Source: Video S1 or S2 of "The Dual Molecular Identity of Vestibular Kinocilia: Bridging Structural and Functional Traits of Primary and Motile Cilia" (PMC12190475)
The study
The authors compare gene expression in cochlear and vestibular hair cells of adult mice, and examine the structure, proteins and behaviour of the kinocilium, the single microtubule-based cilium that stands with the actin-rich stereocilia in each vestibular hair bundle.

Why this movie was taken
It is part of the live imaging of hair bundles in freshly dissected bullfrog (Rana catesbiana) vestibular epithelium. The results say semicircular canal crista; the methods describe the saccular macula in frog Ringer solution. No stimulus or drug treatment is described. It is a single transmitted-light view (DIC, 60x objective, upright microscope) with no fluorescent marker, so grey or bluish tones are optical contrast only. The related figure gives 15 frames per second; whether this file keeps that rate is not stated. No clock, scale bar or labels are visible in the frames supplied.

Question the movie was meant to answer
What do the kinocilia and hair bundles do over time in unstimulated living tissue, and do cells differ?

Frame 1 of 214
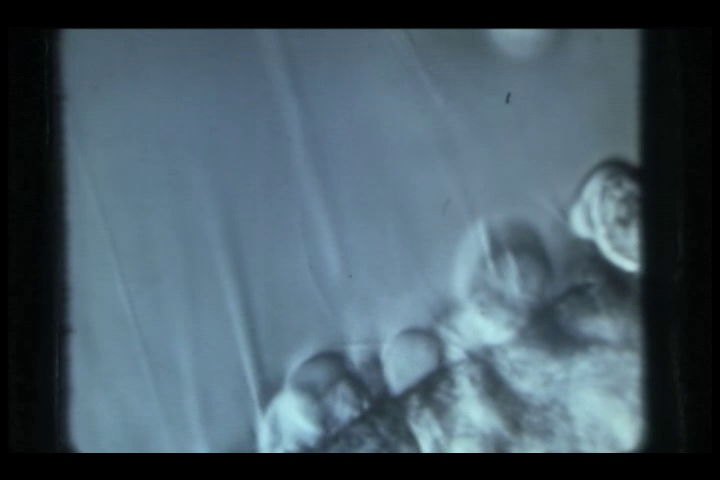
This is a living sheet of bullfrog vestibular hair cells and supporting cells, seen edge-on, with hair bundles reaching from its apical surface into the bath. Each bundle pairs actin-filled stereocilia with one microtubule-based kinocilium, which normally links it to the overlying cupula or otolithic membrane. Deflection toward the kinocilium tightens the tip links and opens transduction channels; the cell depolarises and releases glutamate onto afferent nerve endings.

With no stimulus described, the film asks whether bundles move by themselves. A kinocilium could bend through dynein acting on its axoneme, or be carried passively by stereocilia, whose channel gating and myosin-based adaptation drive spontaneous oscillations in bullfrog saccule, or by fluid flow.

The long, slender processes standing far above the epithelium are probably kinocilia or whole bundles; their length suits a crista better than a saccular macula. They lie roughly parallel, consistent with a shared orientation, and show no obvious covering membrane. Shorter spikes near the large dome may be another bundle. The smooth domes along the apical surface look like membrane blebs or swollen cells, and the granular round body beside them like a shed cell, so dissection has probably stressed some of the tissue. A single frame cannot yet show which processes, if any, are motile.

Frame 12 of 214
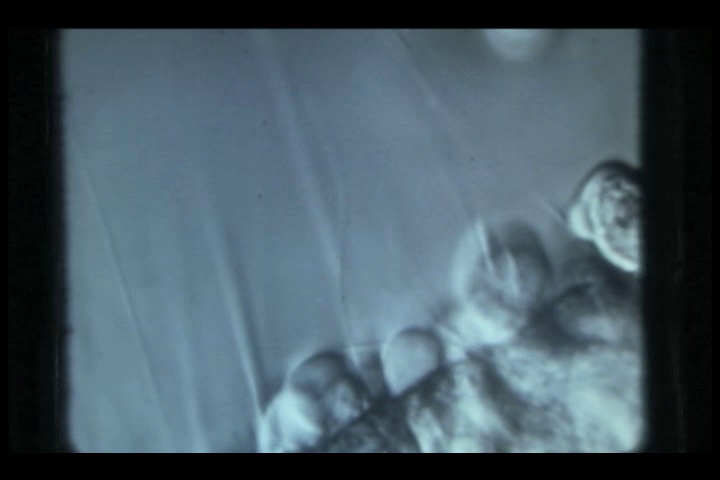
One hair cell moves its kinocilium widely while its neighbours barely move. The thin process rising from the gap between the two smaller domes is bowed toward the long processes on one side for the first three frames, drops out of focus, and stands near upright by about frame 7, its base keeping its place. The return therefore took roughly four frames, or 0.3 s if the file runs at 15 frames per second. Since then the upright shaft has been drifting slowly back toward the long processes.

The spikes by the large dome hold their positions, which argues against drift of the whole tissue. A faint, slender process farther up on the dome side does shift during the return, by about a tenth of the shaft's swing and toward the long processes, so some fluid or mechanical coupling is likely. Dynein sliding the axonemal microtubules could produce the main bend. Spontaneous bundle oscillations in bullfrog saccule are typically only tens of nanometres (PMC4634766), too small to explain this displacement easily. One swing does not yet establish a repeating beat. The domes show no clear growth.

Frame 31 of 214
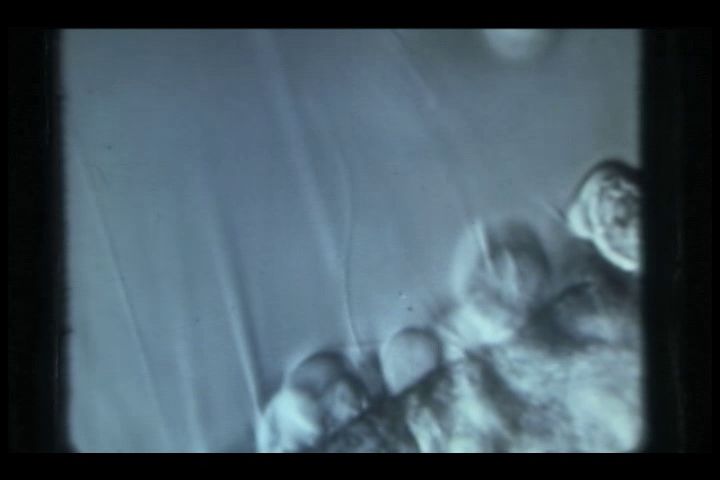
The hair cell between the two smaller domes keeps moving its kinocilium, and the motion now looks like repeated beating: the S-curve of the current frame matches the one about 20 frames ago (1.3 s at 15 frames per second). From near upright, the shaft bowed strongly toward the long processes. It then swung back within about two to four frames to a faint line past upright toward the neighbouring dome, and settled into the S-curve.

During the bow the lower shaft reached its limit first, while the upper shaft went on moving outward for about four more frames. Bends of opposite sign and a base that leads the tip both fit dynein sliding axonemal doublets in a wave travelling outward, although drag on a shaft rocked at its base could also delay the tip.

The slender process on the dome side sways slightly in time with this beat but in the opposite sense, toward the dome while the shaft is bowed. It may be stirred by the flow, tethered, or weakly active. The spikes by the large dome do not move with the beat. The domes remain unchanged, so swelling is unlikely to be pushing the shaft.

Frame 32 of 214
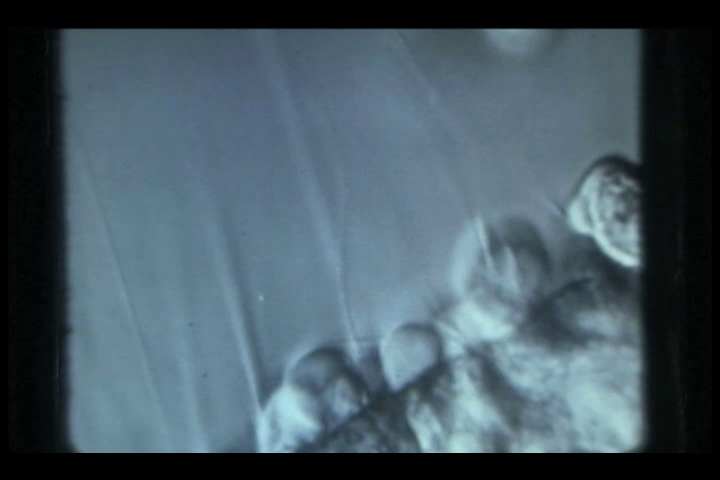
The beating hair cell moves its kinocilium only slightly in this single-frame step (about 0.07 s if the file runs at 15 frames per second). Measured against the tissue, the shaft shifts a little toward the long processes at several heights, its base staying between the two smaller domes, and its upper part looks fainter. This continues the slow drift of the preceding frames, so the S-curve is already the start of the next outward stroke and not a fixed rest. One step cannot show whether dynein is driving it.

The spikes by the large dome, the dome itself and the granular round cell all shift together by a small amount and keep their spacing, so this is a movement of the tissue or the image, not bundle activity. Those spikes therefore still show no movement of their own, and the contrast between cells stands.

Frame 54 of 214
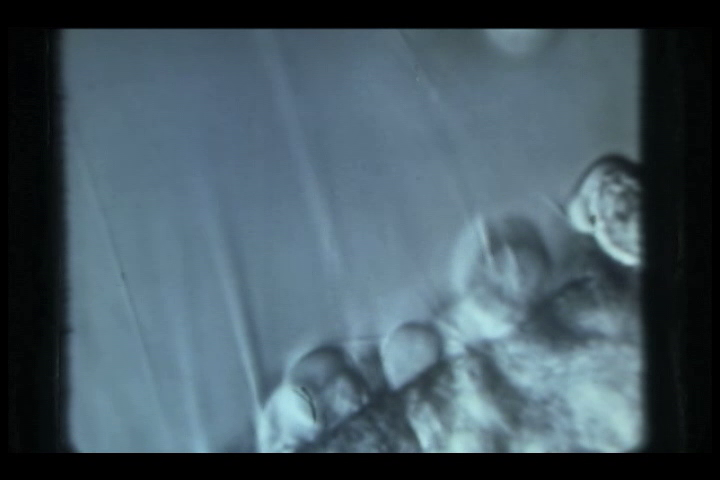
The hair cell between the two smaller domes has put its kinocilium through another full beat, which makes the motion look rhythmic. From near upright, the shaft faded, reappeared bowed strongly toward the long processes, bowed farther, then returned to near upright within about four frames, as in the last beat. It has now faded again. Matching phases recur 19–20 frames apart (roughly 1.3 s at 15 frames per second).

The other structures stay sharp while this shaft fades, so it is probably leaving the focal plane itself, giving a three-dimensional beat. The bend also lies higher on the shaft as the bow deepens: the lower shaft is already turning back while the upper part is still moving outward, as in the previous beat. That fits dynein-driven bending travelling toward the tip, though a lagging, dragged tip would look similar.

Its neighbours show no comparable bending, only the slight sway of the slender process on the dome side. A repeating cycle in one cell makes random flow less likely, but does not identify the motor.

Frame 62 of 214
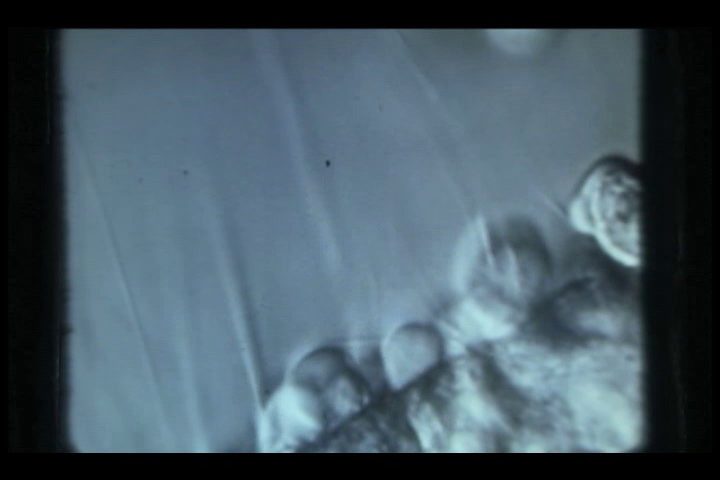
The hair cell between the two smaller domes drives its kinocilium through another bow toward the long processes, and the base clearly leads. The shaft, out of focus at the start, reappears already curving that way and bows strongly within two frames. From then on the lower shaft starts back toward upright while the upper part keeps creeping outward for about four frames more, so the curve is not held but handed up the shaft. The bow is then lost within a frame, and the faint line in the current frame, lying past upright toward the neighbouring dome, is probably the shaft on its fast return.

A reversal that begins near the base and reaches the upper shaft about 0.3 s later (at 15 frames per second) fits dynein activity switching between opposing sets of doublets from the base outward, as in motile cilia. A bundle rocking a flexible shaft against drag could give a similar lag.

The thicker process nearby keeps its shape in its lower part. The difference between cells persists, but whether its bundle is inactive or simply stiffer remains open.

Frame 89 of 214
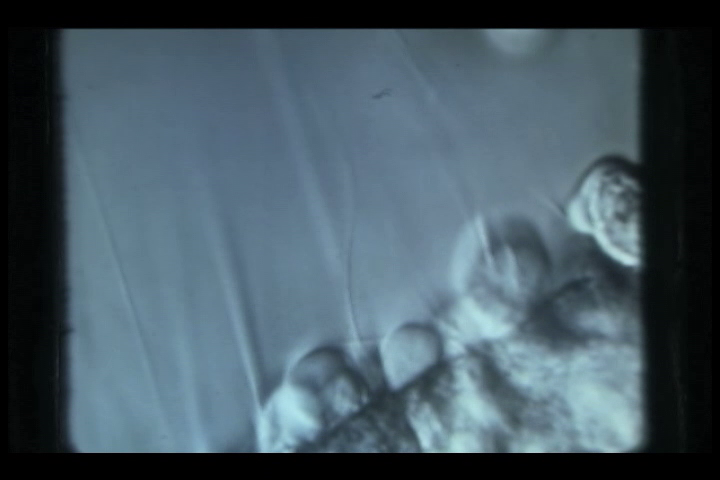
The hair cell between the two smaller domes carries its kinocilium through another full cycle in the same order as before, so it is sustaining a rhythm. The shaft stands near upright with its gentle S-curve, leaves focus, reappears bowed toward the long processes and bends farther over about five frames, its lower part turning back well before its upper part. It then flicks to a faint line past upright on the dome side and is now back in nearly the same S-shape. Matching phases are about 21 frames apart (1.4 s at 15 frames per second), against 19–20 earlier, so the cycle length is slightly irregular.

Airway cilia usually beat ten or more times per second; this is far slower, but spontaneous kinociliary movement has been described in eel ampullae. Repeatable shapes fit a dynein-driven axoneme better than random flow. The stereocilia at its base are not resolved, so whether each beat gates transduction channels is unknown. The spikes by the large dome stay still.

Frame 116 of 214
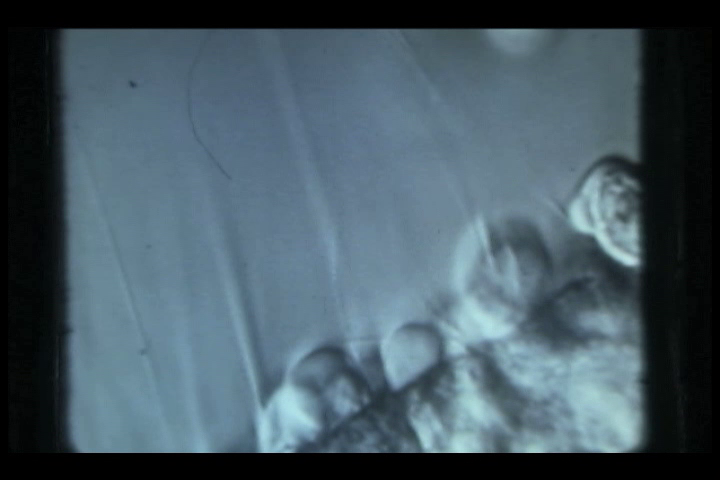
The hair cell between the two smaller domes completes another kinociliary cycle and starts the next, holding its rhythm. The shaft drifts toward the long processes, leaves focus, reappears strongly bowed that way, flicks to a faint line past upright on the dome side, then regains its S-curve. Matching phases are about 23 frames apart (1.5 s at 15 frames per second), the longest interval so far, so the oscillator is loosely timed.

The cycle is lopsided. From the S-curve to the deepest bow of the upper shaft took about 17 frames, whereas the return, including the pass beyond upright, took about five. Such asymmetry could come from dynein driving the two directions unequally. Elastic recoil could speed the return, but would not by itself carry the shaft past its resting position in a viscous fluid.

In an intact ear the cupula or otolithic membrane would load the kinocilium, so dissection may have freed it to swing this widely. The neighbouring long processes still do not beat in this way. The curved thread in the bath, seen only in this frame, is probably film dirt rather than a cilium.

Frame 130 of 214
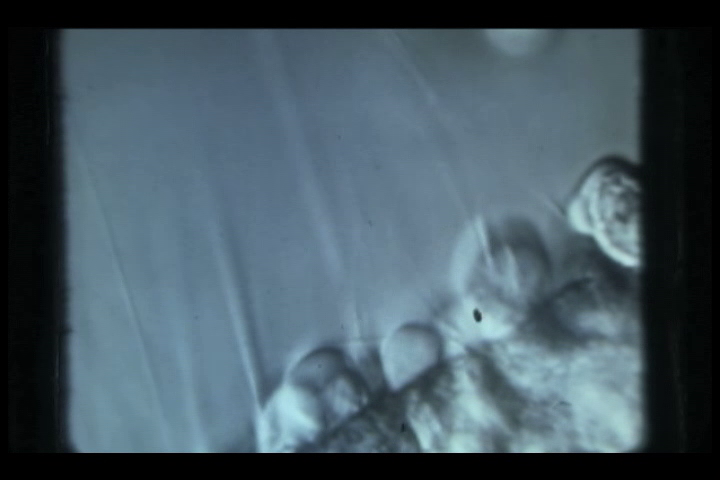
The hair cell between the two smaller domes sends its kinocilium through another bow and return, so the beating persists without any described stimulus. Already well into its outward drift, the shaft fades, reappears bowed toward the long processes, deepens that bow until its lower part slopes low over the apical surface, then vanishes from that side. Two to three frames later (up to 0.2 s at 15 frames per second) a faint line lies past upright toward the neighbouring dome, and by the current frame it too has gone.

The lower shaft turned back about five frames before the upper shaft reached its limit, so the bend again moves outward from the base. Dynein reversing first near the base would do this, and would also carry the shaft beyond upright. A rocking bundle remains possible, because drag alone would make the upper shaft lag.

The spikes by the large dome stay still and the thicker processes do not bow like the shaft, so the difference between cells holds.

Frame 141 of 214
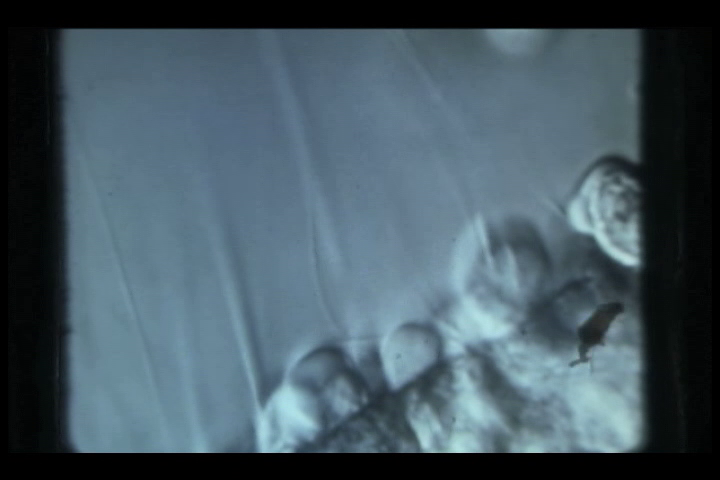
The hair cell between the two smaller domes begins yet another kinociliary stroke, so the spontaneous beating continues. The shaft regains its S-curve within two frames, then leans toward the long processes, leaves focus, and reappears strongly bowed that way about nine frames later (0.6 s at 15 frames per second). Compared at the same point in the cycle, this beat follows the last by about 20 frames. Intervals so far run from about 19 to 23 frames, as in a free-running oscillator without tight timing.

In the bowed shaft the lower part tilts steeply while the upper part stays more upright, as if the tip were trailing. That would fit force generated near the base with fluid drag holding back the rest. Dynein acting in the lower axoneme could do this, but so could a bundle rocking a passive kinocilium.

The spikes by the large dome show no matching swing. The slender process on the dome side does sway a little, toward the dome as the shaft bows the other way, so the cells are not fully independent mechanically; a single flow simply sweeping both shafts along should not move them in opposite directions.

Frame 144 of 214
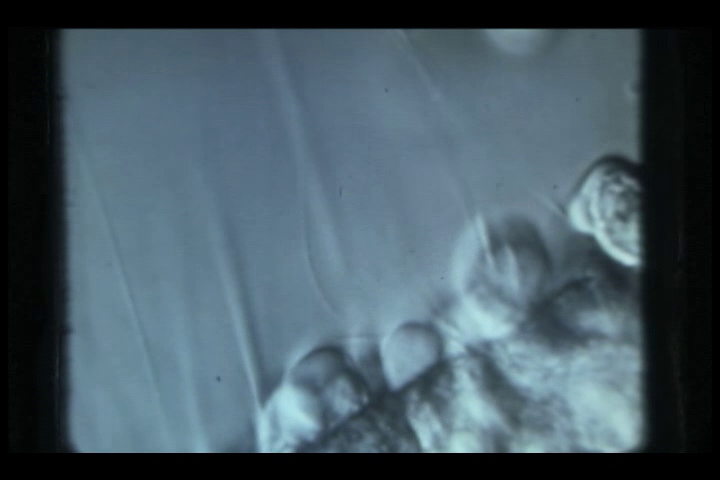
The beating hair cell is already reversing the lower part of its kinocilium while the upper part still travels outward, so the stroke is near its extreme. Over three frames (about 0.2 s at 15 frames per second, one of them a repeat) the upper shaft creeps a little farther toward the long processes, while the part just above the epithelium eases back toward upright and begins to leave focus. The curve grows rounder and its bend moves higher.

What could pass for a hold is therefore the base and the upper shaft moving in opposite directions. It fits dynein switching to the opposing doublets near the base first, with the older bend still passing up the axoneme. A bundle starting to rock the shaft back, with fluid drag delaying the rest, could look the same.

The spikes by the large dome and the thicker processes do not share this bending.

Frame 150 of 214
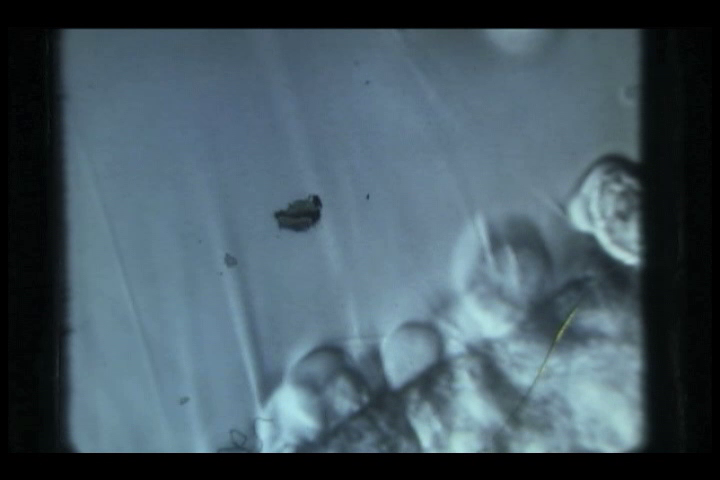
The beating hair cell swings its kinocilium back and past upright, completing the reversal that began near the base. The upper shaft stays bowed toward the long processes for one more frame, then loses that curve within a single frame. One frame later a faint shaft leans from the gap on the side of the neighbouring dome, beyond the position it takes in the S-curve. It fades, and a pale lower shaft then forms near upright. The sweep from full bow to beyond upright took about two frames (0.13 s at 15 frames per second), though one repeated frame makes exact timing less certain.

A bent axoneme releasing stored elastic energy would slow as it neared its resting shape, so a pass beyond upright suggests that opposing dyneins, or a bundle rocking the base, pull it there, provided upright is near rest. The loss and regain of contrast suggest the return runs out of the focal plane. The thicker processes and the spikes by the large dome do not recoil in this way.

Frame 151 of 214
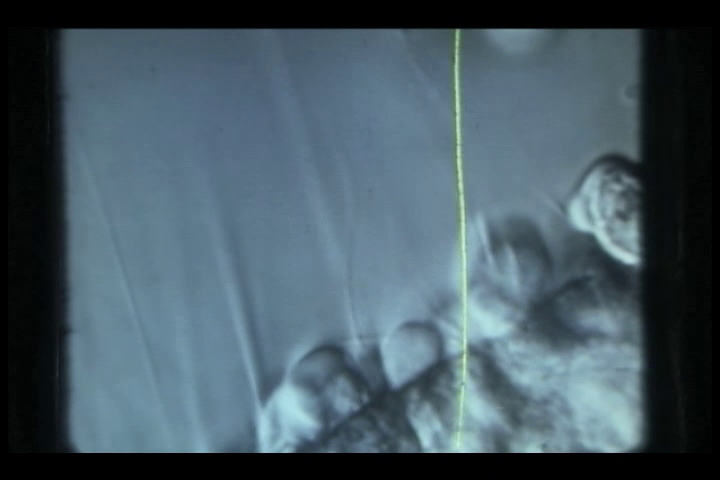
The beating hair cell has brought its kinocilium back to the S-curve that opens each cycle, so this beat seems to be closing. In this one frame (about 0.07 s if the file runs at 15 frames per second) the faint, near-upright shaft becomes clearer, its lower part lying slightly closer to the long stationary processes and its upper part curving gently. The base keeps its place. Since the position changes little while contrast improves, the shaft is probably still settling into the focal plane after its fast return.

The S-curve last formed roughly 19–20 frames ago (about 1.3 s), within the earlier range of 19–23 frames. Returning to the same shape after each loose interval suggests a preferred shape in the cycle, set by the axoneme's elasticity, its dynein activity or both.

The neighbouring processes and the spikes by the large dome do not change with it. The long bright line crossing the tissue is a film artefact, not a cilium.

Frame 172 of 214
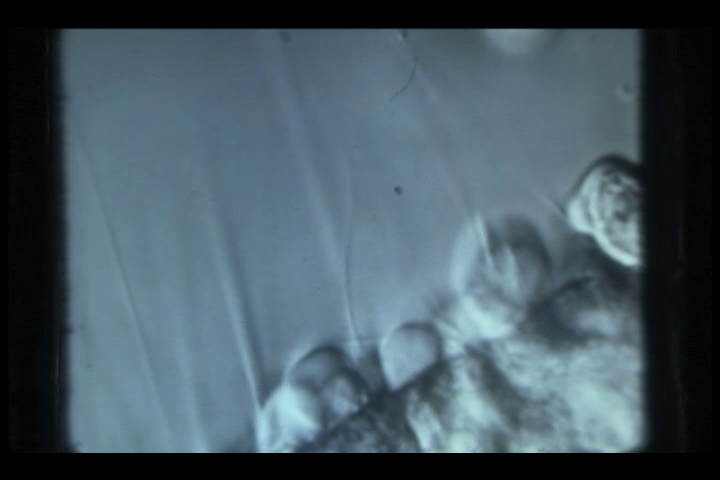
The hair cell between the two smaller domes drives its kinocilium through one more complete cycle, and the return now gives a better clue to active force. From the S-curve, the shaft leaves focus, reappears bowed toward the long stationary processes, and is deeply bowed about ten frames after the start. Within four more frames a faint line, probably the shaft, lies past upright toward the neighbouring dome; the S-curve then re-forms and starts leaning outward again.

At this scale viscosity overwhelms inertia, so a passively recoiling shaft should creep back to its resting shape without overshooting. Passing beyond upright therefore suggests that opposing dyneins, or a bundle rocking the base, actively pull it back, provided upright is near rest and that faint line is the shaft.

Matching S-curves are 21 frames apart (1.4 s at 15 frames per second), within the earlier range. The thicker processes and the spikes by the large dome still do not beat.

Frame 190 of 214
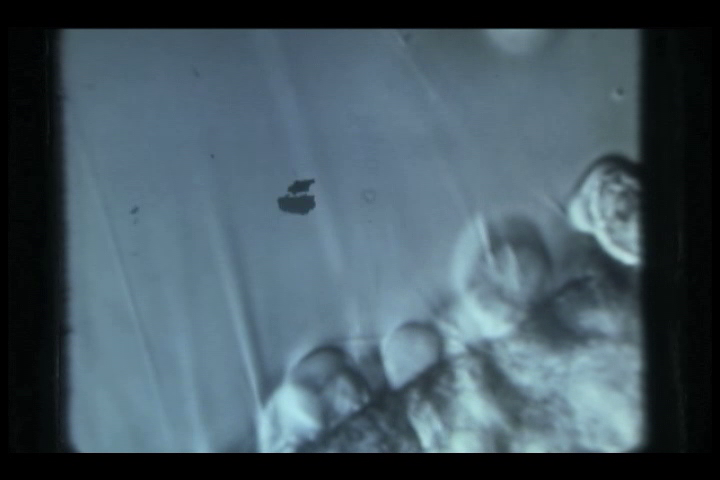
The hair cell between the two smaller domes drives its kinocilium through another bow and return, and again pulls it beyond upright. From the S-curve, the shaft leans toward the long processes, fades and reappears strongly bowed within about nine frames. Over the next four or five the upper shaft creeps farther outward while the lowest part moves back toward upright and blurs. Within another frame or two the bow is gone, and a faint line lies past upright toward the neighbouring dome. Its recurrence at this point in beat after beat strengthens the case for an active return rather than elastic recoil alone.

The return therefore begins near the base, and partly out of plane, before the upper shaft has finished its outward stroke. Opposing dyneins switching on first in the lower axoneme would explain this, as would a bundle starting to rock back.

Deep bows are about 22 frames apart (1.5 s at 15 frames per second), so the loose rhythm holds. The spikes by the large dome remain still.

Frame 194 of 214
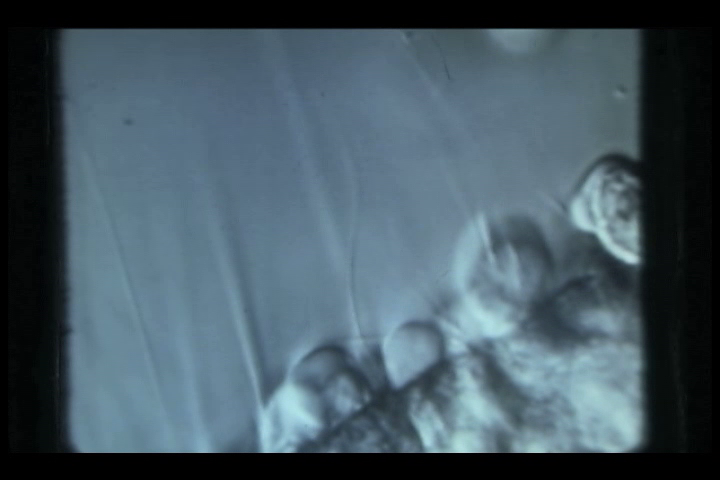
The beating hair cell returns its kinocilium to the S-curve, closing another cycle. The faint line past upright is gone within one frame, as a pale lower shaft forms nearer the long processes; the next frame shows a clear lower edge leaning that way with the upper part curving back upright. All this takes about two frames (0.13 s at 15 frames per second). The shaft then drifts only slightly, although one of these frames is a repeat, so the slow phase may be shorter than it looks. The S-curve last formed roughly 23 frames ago, a long interval in this loose rhythm.

Because the line past upright disappears as the shaft re-forms, the two are probably one kinocilium seen in succession, which supports an overshoot and hence an active return.

Opposite curvatures along one shaft still fit dynein acting unequally along the axoneme, but a rocking base working against fluid drag could also shape it. The spikes by the large dome stay still.

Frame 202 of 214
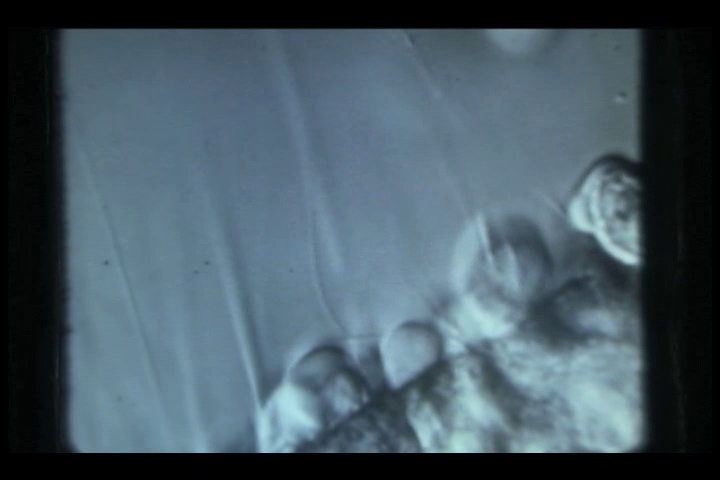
The hair cell between the two smaller domes starts another kinociliary stroke after a slow phase in the S-curve. The shaft eases outward for a frame or two, leaves focus for several frames, then reappears bowed toward the long processes about six frames later (0.4 s at 15 frames per second) and deepens its bow in the next. Strong bows are again about 20 frames apart, so the rhythm persists.

While the shaft is out of focus, a short pale segment in the gap below it stays nearly in place. If this is the kinocilium's base or its bundle, the swing arises mostly above it, which would favour dynein bending the lower axoneme over a bundle rocking a passive shaft. It could, however, be an unrelated structure.

The bowed shaft crosses the blurred outline of a thicker process without bending it visibly near its lower end. Higher up, the same process has been swaying very slightly at the beat rhythm, as has the slender process on the dome side, so the beat is probably felt by its neighbours through the fluid or through links not resolved here.

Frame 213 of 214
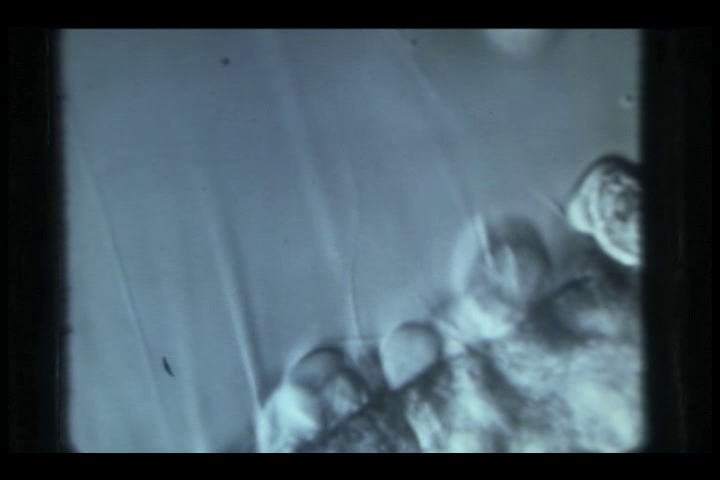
The beating hair cell finishes one more kinociliary cycle as the film ends. The upper bow toward the long processes deepens for four frames while the lowest shaft is already turning back, and it is lost over the next frame or two. A faint line then lies past upright, toward the neighbouring dome; within about two frames a pale shaft stands in its place nearer the long processes and sharpens into the S-curve. This order has recurred in beat after beat, which supports an actively driven return.

The pale segment in the gap again keeps its place below the shaft, favouring bending by axonemal dynein over a rocking bundle, though neither the motor nor the bundle is resolved.

S-curves are about 21 frames apart (roughly 0.7 beats per second at 15 frames per second). The spikes by the large dome show no movement with the beat, and the long processes only a slight sway, so these cells differ visibly in how far they move, whether from motor activity, stiffness or health after dissection.

